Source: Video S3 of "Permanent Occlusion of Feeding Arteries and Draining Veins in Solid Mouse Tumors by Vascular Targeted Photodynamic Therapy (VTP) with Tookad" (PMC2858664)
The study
The authors graft MADB106 rat mammary carcinoma cells into the earlobe of CD1 nude mice and use live imaging to follow tumor and normal vessels during vascular-targeted photodynamic therapy (VTP). The photosensitizer Tookad (10 mg/kg) is injected into the tail vein and produces reactive oxygen species when lit at 763 nm.

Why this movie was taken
It follows blood flow at the junction between the tumor and its main vessels by fluorescence intravital microscopy in an anaesthetised mouse. About 1% of circulating red blood cells are donor cells stained with the fluorescent dye 4-Di-10-ASP, so moving bright specks report flow. Single grayscale view; opening labels mark the tumor (upper right), its feeding artery (FA), draining vein (DV) and surroundings. The paper does not identify the larger pale round spots. Protocol: 5 min light alone (control), then Tookad under continued light (VTP), standard light-off 10 min later. The whole ear is lit, including healthy tissue. The counter turns red at VTP onset; the last printed time is 30.221 min. Playback seems edited. No scale given.

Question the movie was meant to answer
Does blood flow in the FA, DV and surrounding vessels change during and after treatment, and if so how and when?

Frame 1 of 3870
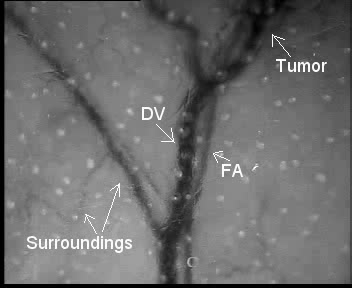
The tumor depends on a main supply pair: the feeding artery (FA) should carry blood up to it, and the draining vein (DV) should return that blood toward the base of the ear. The two run side by side, the vein broad and dark, the artery narrower and paler, as expected of a thinner, higher-pressure column of blood. Blood probably looks dark because hemoglobin absorbs light and most red cells are unlabelled. Branches from the tumor side converge into the DV, and a vessel from the surrounding skin joins it further down, so the vein probably collects from both tumor and normal tissue.

The experiment asks whether these paths respond differently to VTP. Tookad is known from other work to stay largely within the circulation, so light should generate reactive oxygen species inside the vessels, where they can affect endothelium, vessel tone and blood cells.

At this untreated starting point, the labelled vessels are continuous and blood-filled, without obvious narrowing or leakage. That shows filling, not flow, since only moving labelled red cells can report flow. The pale round spots also lie scattered outside the vessels, so most are not circulating cells; they are possibly autofluorescent skin glands or follicles.

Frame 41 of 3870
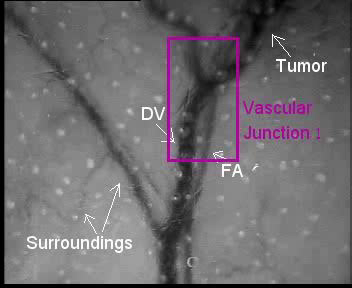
The vessels show no visible change over this interval: the DV, the FA and the skin vessel keep the same width and darkness, and even the small specks inside them stay in place. Labelled red cells in a perfused vessel should shift between frames, so this is probably a held opening image and should not be read as stopped flow.

The authors now single out the first vascular junction, where two tumor-side branches merge into the DV with the FA alongside. Inflow and outflow pass close together here, so the site can show which fails first. If the artery closes, inflow should stop and venous outflow should fade as the tumor drains; if the vein or tumor bed blocks first, cells should slow or back up behind the obstruction. The skin vessel joins the DV below this point, so blood in the junction's venous segment should come mainly from the tumor side.

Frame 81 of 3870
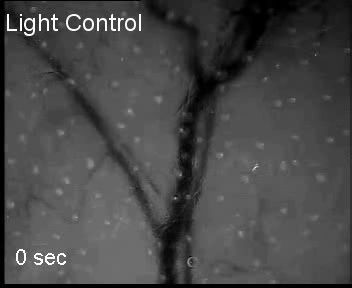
The tumor's circulation now enters the control period: light reaches the ear, but without Tookad there is no sensitizer in the blood to turn that light into a burst of reactive oxygen species. These 5 minutes test whether heating, or light absorbed by hemoglobin or by the dye in the labelled cells, can disturb flow by itself. At 0 sec the FA, DV and skin vessel keep their calibre and branching. The whole field is dimmer, tissue and vessels alike, so this is an exposure difference, not a change in blood filling.

A small sharp speck now lies in the upper FA, where none was evident before, and is probably a labelled red cell; one position cannot give its speed or direction. By contrast, several spots over the DV have not moved, so they probably sit in the overlying skin like those elsewhere. They should not be counted as stalled cells later.

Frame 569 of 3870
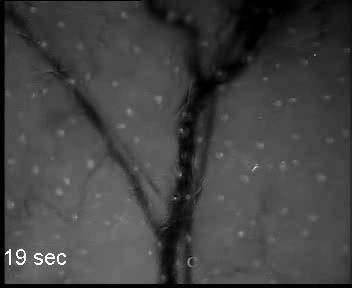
Blood keeps circulating under light alone, and the network holds its tone through the first 19 sec. In the skin microvessels, labelled red cells can be followed from place to place: they file along curved paths above the skin vessel and along a fine vessel beyond the FA, moving away from the tumor there, and one passes near the tumor-side branches toward the confluence. They cover roughly one skin-vessel width per second or a little less. The speck in the upper FA has gone, which fits a labelled cell carried away.

The blood texture inside the skin vessel and DV is replaced almost completely within a fraction of a second, unlike a standing column, so flow in the large vessels is probably too fast to resolve here.

The FA keeps its contrast and the DV and skin vessel show no sustained change in calibre. Neither spasm nor blockage is evident without Tookad, though 19 sec is too short to exclude slow heating effects. One sharp speck in the skin on the FA side, toward the tumor, stays put throughout; it may be a lodged cell or a fixed skin feature, and does not by itself show stopped flow.

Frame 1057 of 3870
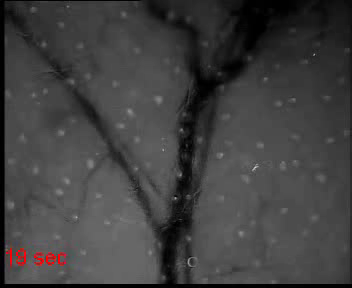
Tookad is now in the blood under light, and the circulation begins to slow and tighten within the first 19 sec. Blood patterns in the skin vessel travel toward its junction with the DV at about eight vessel widths per second between 5 and 10 sec, but at only about four by 10–19 sec. From about 14 sec the FA also pales, losing roughly a quarter of its contrast near the confluence. The skin spots stay equally sharp, so defocus is unlikely. Early arterial constriction, reducing inflow to tumor and skin together, would explain both changes. Reactive oxygen species forming in the vessels could trigger it, but spontaneous vasomotion is an alternative: ear arterioles of awake mice commonly contract irregularly [PMC4188025].

The DV and skin vessel keep their calibre without obvious leakage, and DV blood still moves toward the base of the ear. Labelled cells continue along microvessels, including the fine vessel beyond the FA, and a new pair appears in the skin between the DV and skin vessel.

The side branch becomes slightly easier to see, possibly because slower drainage packs more red cells into it, though absorption by Tookad could add to this. The lone speck on the FA side predates VTP, so it is not a treatment-induced blockage.

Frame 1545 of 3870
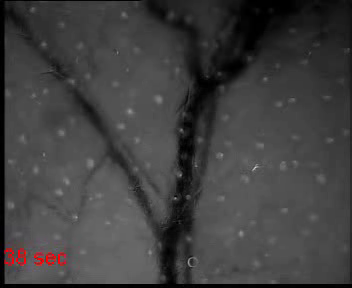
The FA closes transiently and starts to reopen, the first clear vascular response to VTP. From about 23 sec its blood column fades, and by 28–30 sec it almost vanishes near the confluence and loses about half its contrast lower down. It then refills, nearly back to its starting darkness by 38 sec. The slender vessel beside the skin vessel, probably its companion arteriole, fades and returns in step. The DV, tumor branches and skin vessel remain dark and the skin spots stay sharp, so this is an arterial change, not defocus. Loss and recovery in two arteries at once fits smooth-muscle constriction followed by relaxation; a passing platelet plug could contribute but should not affect both alike.

Skin drainage follows the artery: blood in the skin vessel slows to about three vessel widths per second around 19–29 sec, then recovers to about six by 34–38 sec, always moving toward the DV. DV blood also keeps moving toward the ear base, so inflow is cut back but circulation does not stop.

From 24 to 38 sec the bright specks along the skin vessel's side branch are probably one labelled cell, creeping away from the fork and nearly halting at the end. It may lie in a finer vessel alongside the branch, whose dark content drifts toward the fork. The long-stationary speck on the FA side, toward the tumor, disappears at 38 sec, so it may have been a lodged cell that broke free, though bleaching could also hide it.

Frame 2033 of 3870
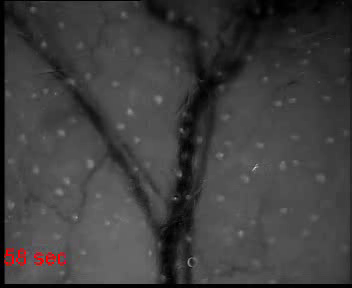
After its transient closure the FA refills fully by about 41 sec, and its probable companion arteriole becomes more distinct than before treatment, so the arteries have probably relaxed and even overshot. Flow recovers with them: blood in the skin vessel moves toward the DV at about six widths per second or faster, and DV blood moves toward the ear base. Labelled cells again travel through many skin microvessels, including those beyond the FA.

The tumor's venous bed does not share this recovery. From about 50 sec the broad branch entering the DV from the tumor pales and separates into thinner dark strands, and by 58 sec the confluence is narrower too. The FA is still fully dark until about 56 sec, so the branch is losing blood while this stretch of artery stays open. Less blood probably arrives through the tumor because its bed, or the artery further upstream toward it, is constricted or blocked; constriction of the branch itself could add to this. A plug downstream in the DV would more likely back blood up.

At 57–58 sec the FA starts to fade again. Meanwhile a winding skin microvessel between the skin vessel and DV, and short dark segments beyond the FA, become visible and probably hold more red cells; the skin spots have not changed sharpness, which makes a focus change a weak explanation.

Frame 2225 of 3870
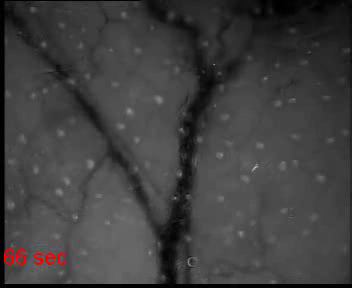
The FA closes a second time, now completely. Between 58 and about 66 sec its blood column fades steadily, until the stretch toward the confluence cannot be told from tissue. The probable companion arteriole disappears over the same seconds, as it did during the earlier transient closure.

Both larger veins persist and the skin spots and microvessels stay sharp, so defocus is unlikely. Simultaneous loss in two arteries again favours smooth-muscle contraction squeezing the lumen over a single clot, which should leave packed, dark red cells. Reactive oxygen species could trigger this by injuring endothelium or through platelet-derived constrictors, but neither is visible here. In a companion movie of the study with stained platelets and leukocytes, bright aggregates gather on vessel walls within the first minute, so both may act together.

The broad tumor branch keeps emptying, which fits falling inflow. The DV narrows, but its blood still moves toward the ear base, at about one DV width per second around 58–63 sec, so the tumor side is draining rather than blocked downstream. Because the skin's probable arteriole responds too, the constriction is apparently not tumor-specific.

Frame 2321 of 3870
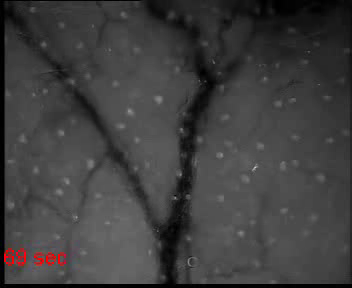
The arterial side stays shut and the emptying spreads into the veins: from 66 to 69 sec the FA and the skin vessel's probable companion arteriole do not refill. The tumor branch pales further, and the confluence and DV narrow slightly, as expected if draining blood is not replaced, though active venous constriction could add to this. DV blood still moves toward the ear base, so this is drainage, not arrest.

The skin vessel's side branch and the winding microvessel stay darker and more continuous than before treatment, probably because they hold more red cells now that arterial pressure is low, but they do not change visibly within these 3 sec.

A few labelled cells can still be followed, near the confluence and in the skin above the skin vessel, while none can be followed in the skin beyond the FA. The bright speck beyond the FA and the spot near the side branch's fork were there before treatment, so they are fixed skin features and say nothing about stalled flow.

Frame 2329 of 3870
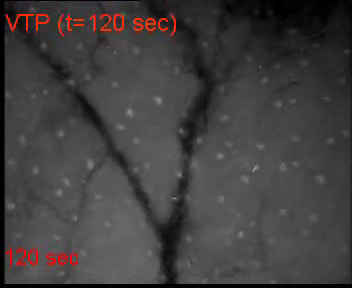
The draining side has lost much of its blood. Over the 51 sec skipped by the edit, the DV becomes uneven: its upper part stays broad, but it tapers abruptly midway down to a thinner, paler column before the junction with the skin vessel, holding about half the blood it showed at 69 sec. The tumor branches feeding it pale further, and the FA has not refilled. Collapse from lost inflow would probably narrow the vein more evenly, so local venous constriction probably adds to it, with packed cells or a forming clot perhaps holding the wider part open. Neither can be identified here.

The skin vessel does not share this emptying: it stays dark and as wide as before, so normal skin probably still sends blood into the trunk below the junction. Its side branch and the winding microvessel look slightly fainter, but the image is softer after the cut, so this is probably focus rather than emptying.

A single view after the cut cannot show whether the remaining DV blood moves. The specks beyond the FA and beside the lower DV are fixed features seen since the start, so their staying in place does not mean that flow has stopped.

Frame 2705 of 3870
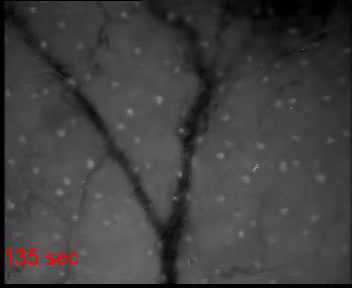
The artery stays shut but the veins are still draining: from 120 to 135 sec the FA and the skin vessel's probable companion arteriole do not refill, so their closure is sustained rather than a second brief spasm. In the DV, dark and pale patches travel toward the ear base through the thin column, at about one of its narrowed widths per second, slowing by roughly a third over these 15 sec. The tumor side is therefore emptying at a dwindling rate, as expected when inflow has stopped and residual blood runs down. The thin column darkens slightly as flow slows.

The skin vessel keeps its calibre and its pattern still changes quickly, shifting toward the junction at probably about eight vessel widths per second. Normal skin therefore still drains much faster than the tumor, presumably supplied by arterioles outside this view or too fine to see.

Some labelled cells still travel through skin microvessels on the skin-vessel side, while none can be followed beyond the FA. The bright specks beyond the FA and at the lower DV are fixed features that predate treatment. The winding microvessel is distinct again, so its earlier fading was probably focus.

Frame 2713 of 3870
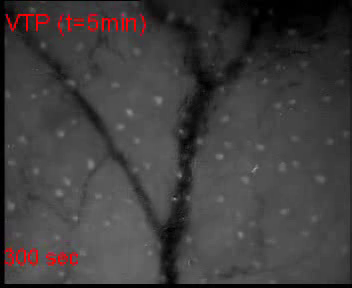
The veins at the junction have refilled while the FA still shows no blood column, so the shutdown is no longer uniform. During the 165 sec skipped by the edit, the pale tumor-side branch became a darker, broader vessel again, and the DV widened below the confluence, including its thin lower column, regaining about the blood it held at 69 sec. The draining seen at 120–135 sec has therefore ended or been overtaken, though the FA's closure appears to persist.

Venous constriction has probably relaxed, letting blood pool in a low-pressure vessel. That blood could have backed up from the DV's downstream end, drained slowly from the tumor, or arrived through another artery; the cut hides its direction. Refilling is thus not proof of restored flow.

The skin vessel remains slender and holds slightly less blood than at 135 sec, and its side branch is fainter downstream, so the skin has not refilled in parallel.

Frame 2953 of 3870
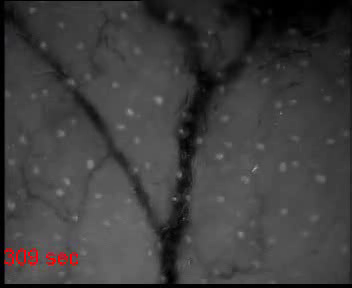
Blood in the DV is now moving the wrong way. From 300 to 309 sec dark and pale patches creep up the vein from the skin vessel's junction toward the tumor, at about a quarter of a DV width per second, opposite to the drainage still visible at 120–135 sec. The FA stays without a blood column, so the refilled DV is probably being filled from below: with no arterial pressure behind it, the tumor's vein takes in blood from the skin vessel and the trunk. This supports backflow rather than restored tumor perfusion.

Normal skin keeps draining, but more slowly. Patterns in the skin vessel travel toward the junction at about four vessel widths per second, and its side branch carries blood toward the fork. Below the junction the trunk moves toward the ear base only slowly.

The DV, tumor branches and skin vessel keep their calibre over these 9 sec. Light is still on, so reactive oxygen species may continue to reinforce arterial closure. Few labelled cells can be followed, and none beyond the FA; the bright specks there and at the lower DV are fixed. The side branch becomes easier to trace, so its faintness at 300 sec was probably partly focus.

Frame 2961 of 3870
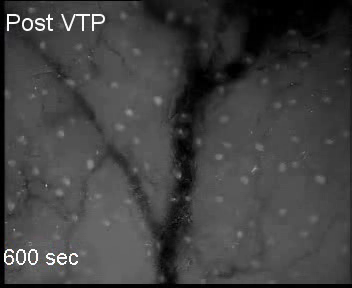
By the standard end of treatment light at 600 sec, the tumor's draining side has become more engorged while the FA still shows no blood column. Across the 291 sec cut, the confluence and DV broaden and darken, with a blurred dark margin beside the upper vein. With no visible arterial refilling, blood is probably pooling in a relaxed or injured vein; the backward creep seen at 300–309 sec makes filling from downstream the likelier source, though slow drainage from the tumor could add to it. The soft margin could mean red-cell or plasma leakage, but defocus could give the same look.

The skin vessel diverges: it is paler and thinner, especially upstream, so it probably holds less blood, through lost inflow or constriction. New specks lie in skin microvessels, but a single view after the cut shows no motion.

Once the treatment light stops, new photochemical oxidation should quickly cease. Lasting closure from here would therefore point to established spasm, clotting or endothelial injury rather than continuing oxidant production.

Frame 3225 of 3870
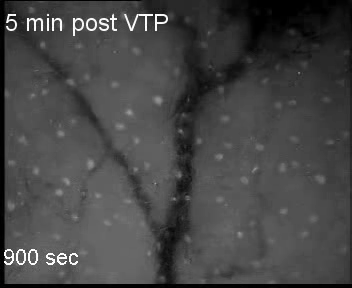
The tumor's vein stands still while normal skin keeps draining. From 600 to 610 sec the DV's blood pattern holds nearly in place, so the engorged vein is close to stagnant. In the skin vessel, dark and pale patches travel steadily toward the junction at about two vessel widths per second, and blood in the side branch moves toward the fork, so skin drainage persists but is slower than at 300 sec. Below the junction the trunk carries it on slowly. Coarse patches moving this slowly suggest clumped red cells separated by plasma.

The arterial closure outlasts the treatment: 5 min after VTP the FA still has no visible blood column, so ongoing oxidant production is no longer needed to explain it. Sustained spasm, platelet or clot plugging, or endothelial injury probably keeps it shut, though these look alike here.

After the cut to 900 sec, the confluence and DV are narrower and paler, so the engorged tumor-side veins have lost blood, by slow drainage or renewed constriction. The soft dark margin has also receded, which makes red-cell leakage less likely, since escaped cells should not clear this fast. The skin vessel remains paler than before treatment, with a dark patch upstream that may be a clump in transit. The finest vessels blur at the cut.

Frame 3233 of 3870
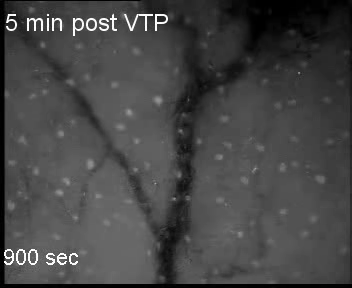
Normal skin is still draining, even within this same second: the dark and pale patches in the skin vessel shift a fraction of a vessel width toward the junction with the DV. The tumor's vessels show no such shift; the FA stays without a blood column, and the DV and its tumor-side branches keep their calibre and pattern. This fits a sustained arterial closure with nearly standing blood in the tumor's vein, although under a second is too short to exclude a slow creep there.

The skin vessel's side branch becomes traceable again down to its finer continuation, as do neighbouring skin microvessels. They sharpen together and too fast for refilling, so the image has probably just cleared after the cut and these microvessels still hold red cells.

The bright specks beyond the FA and at the edge of the lower DV keep their places as they have since before treatment, so they are fixed features rather than stalled cells.

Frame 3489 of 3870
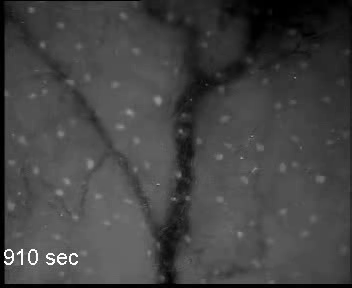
Blood in the normal skin's drainage is moving steadily, while the tumor's arterial supply stays shut. From 900 to 910 sec dark patches and paler gaps travel down the skin vessel toward the DV junction at about one and a half vessel widths per second, without a pause, and blood in the side branch moves toward the fork to join it. Neighbouring skin spots hold their places, so this is flow, not flicker. The patches are probably clumped red cells separated by plasma, a sign of low pressure and slow inflow. With the probable companion arteriole still not visible, the blood may arrive through other skin vessels.

The tumor's side does not share this. The FA regains no blood column, and the pattern in the DV creeps only slightly, toward the tumor if anything, so some skin blood probably still backs up into it while most passes slowly down the trunk. The DV and tumor branches keep their calibre.

A few labelled cells can be followed in microvessels on the skin-vessel side. Small bright points appear beyond the FA, but none could be followed as a passing cell.

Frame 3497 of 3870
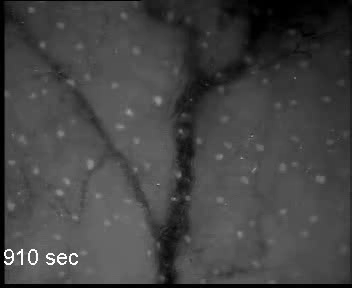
The skin vessel's blood keeps advancing toward the DV within this same second: its dark patches and paler gaps shift together by about a third of a vessel width, the same step as over the preceding seconds, while the skin spots beside it stay put. Drainage from normal skin therefore continues about 5 min after treatment light ended. The side branch blurs and breaks into segments over the same moments, which may be passing gaps in its own column with some loss of image sharpness.

The tumor's supply does not change: the FA stays without a blood column, and the DV and its tumor-side branches keep their calibre. The arterial closure still holds, with blood in the DV almost standing. Under a second is too short to show any slow creep there.

The fixed specks beyond the FA and at the lower DV keep their places and say nothing about flow.

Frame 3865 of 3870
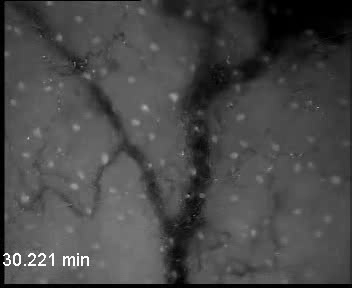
The tumor's arterial supply shows no recovery about 20 min after treatment light ended, but circulation in normal skin is plainly active. The FA has no visible blood column through 30.221 min. The confluence is broad, dark and soft-edged again, and the DV's pattern shows no net movement, so its blood is probably pooled and stagnant. Leakage could also soften the edge, but so could defocus.

Across the view, labelled cells travel along a web of skin microvessels on both sides of the tumor's vessels, including those beyond the FA where none could be followed since it closed. They move at speeds similar to the control period, although slow cells are easier to see, so their number does not measure flow. The skin vessel has widened and darkened.

Its blood now runs backward. Patterns in the skin vessel move away from the DV junction at about two to three vessel widths per second, the trunk moves slowly up toward the junction, and side-branch blood still reaches the fork. Normal skin has probably found another venous outlet beyond the upper end of this vessel, perhaps because pressures have shifted or drainage lower down is obstructed.

The speck at the lower DV moves with the tissue, so it is a fixed feature; the one beyond the FA has faded, which does not show a freed cell. Overall, the FA closed by about 65 sec and stayed shut, while normal skin kept or regained flow.

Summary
The FA supplies the tumor; the DV collects blood from tumor branches and, further down, a skin vessel. Light alone changed nothing visible in the 19 sec shown, and labelled cells moved through skin microvessels. With Tookad, the skin vessel's flow slowed from about 10 sec and the FA paled from about 14 sec. The FA and the skin vessel's probable companion arteriole then nearly emptied by 28–30 sec and refilled by about 41 sec, a transient constriction.

From about 50 sec the tumor branch of the DV paled while the FA was still open. The FA and arteriole closed again between 57 and 65 sec, and the FA did not reopen. DV blood kept draining toward the ear base, slowing through 135 sec as the vein narrowed. By 300 sec the DV had refilled and its blood crept backward toward the tumor; at 600 sec it was engorged and almost still.

The skin vessel kept draining toward the DV through 910 sec, ever more slowly. At 30 min skin microvessels carried many labelled cells, and blood in the skin vessel ran backward, away from the DV. Arterial constriction is the probable cause, with clotting or endothelial injury perhaps sustaining closure.

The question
Yes, and differently in each vessel. The FA lost its blood column twice: transiently around 23–38 sec (lowest near frame 1310) and lastingly by about 65 sec (frames 2033–2225), without recovery through 30.221 min, so its flow very probably stopped. The DV slowed but still drained at 120–135 sec (frames 2329–2705), moved slowly backward at 300–309 sec (frames 2713–2953), and was nearly stagnant from 600 sec, so its refilling was not restored perfusion. The skin vessel slowed during the first arterial constriction, recovered, then fell to about four widths per second at 300 sec, two at 600 sec and one and a half at 900 sec; at 30 min it moved at two to three, in reverse. Cells could not be followed beyond the FA from its second closure until 30 min. Flow inside the FA, and large-vessel speed during the control, were too fast or faint to resolve, and gaps between clips hide when the directions changed. Only one animal is shown.

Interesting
1. The FA and the skin's probable arteriole constricted, reopened and closed again together. This could mean an early reversible spasm followed by a sustained one, in illuminated arteries whether or not they feed the tumor; spontaneous vasomotion could explain the first dip. I am confident of the changes, less of the arteriole's identity. Label smooth muscle and platelets, add a vasodilator, and record longer without Tookad.

2. The DV refilled by backflow. Blood crept from the skin vessel's junction toward the tumor at 300–309 sec, so a full, dark tumor vein need not mean perfusion. I am confident of the direction in that clip, less that it explains all the engorgement. Record the missing minutes, and temporarily block the skin vessel to see whether the DV still fills.

3. Skin drainage had reversed by 30 min, which could reflect a new outlet upstream or obstruction toward the ear base. I am fairly confident of the reversal, unsure of its cause. Image the ear base and the whole venous network, with clot labels.

4. The tumor branch paled while the FA was open, after its first constriction. Blockage may therefore begin inside the tumor. Confidence is moderate. Image tumor, FA and DV together with fast velocity measurements, repeating across animals.

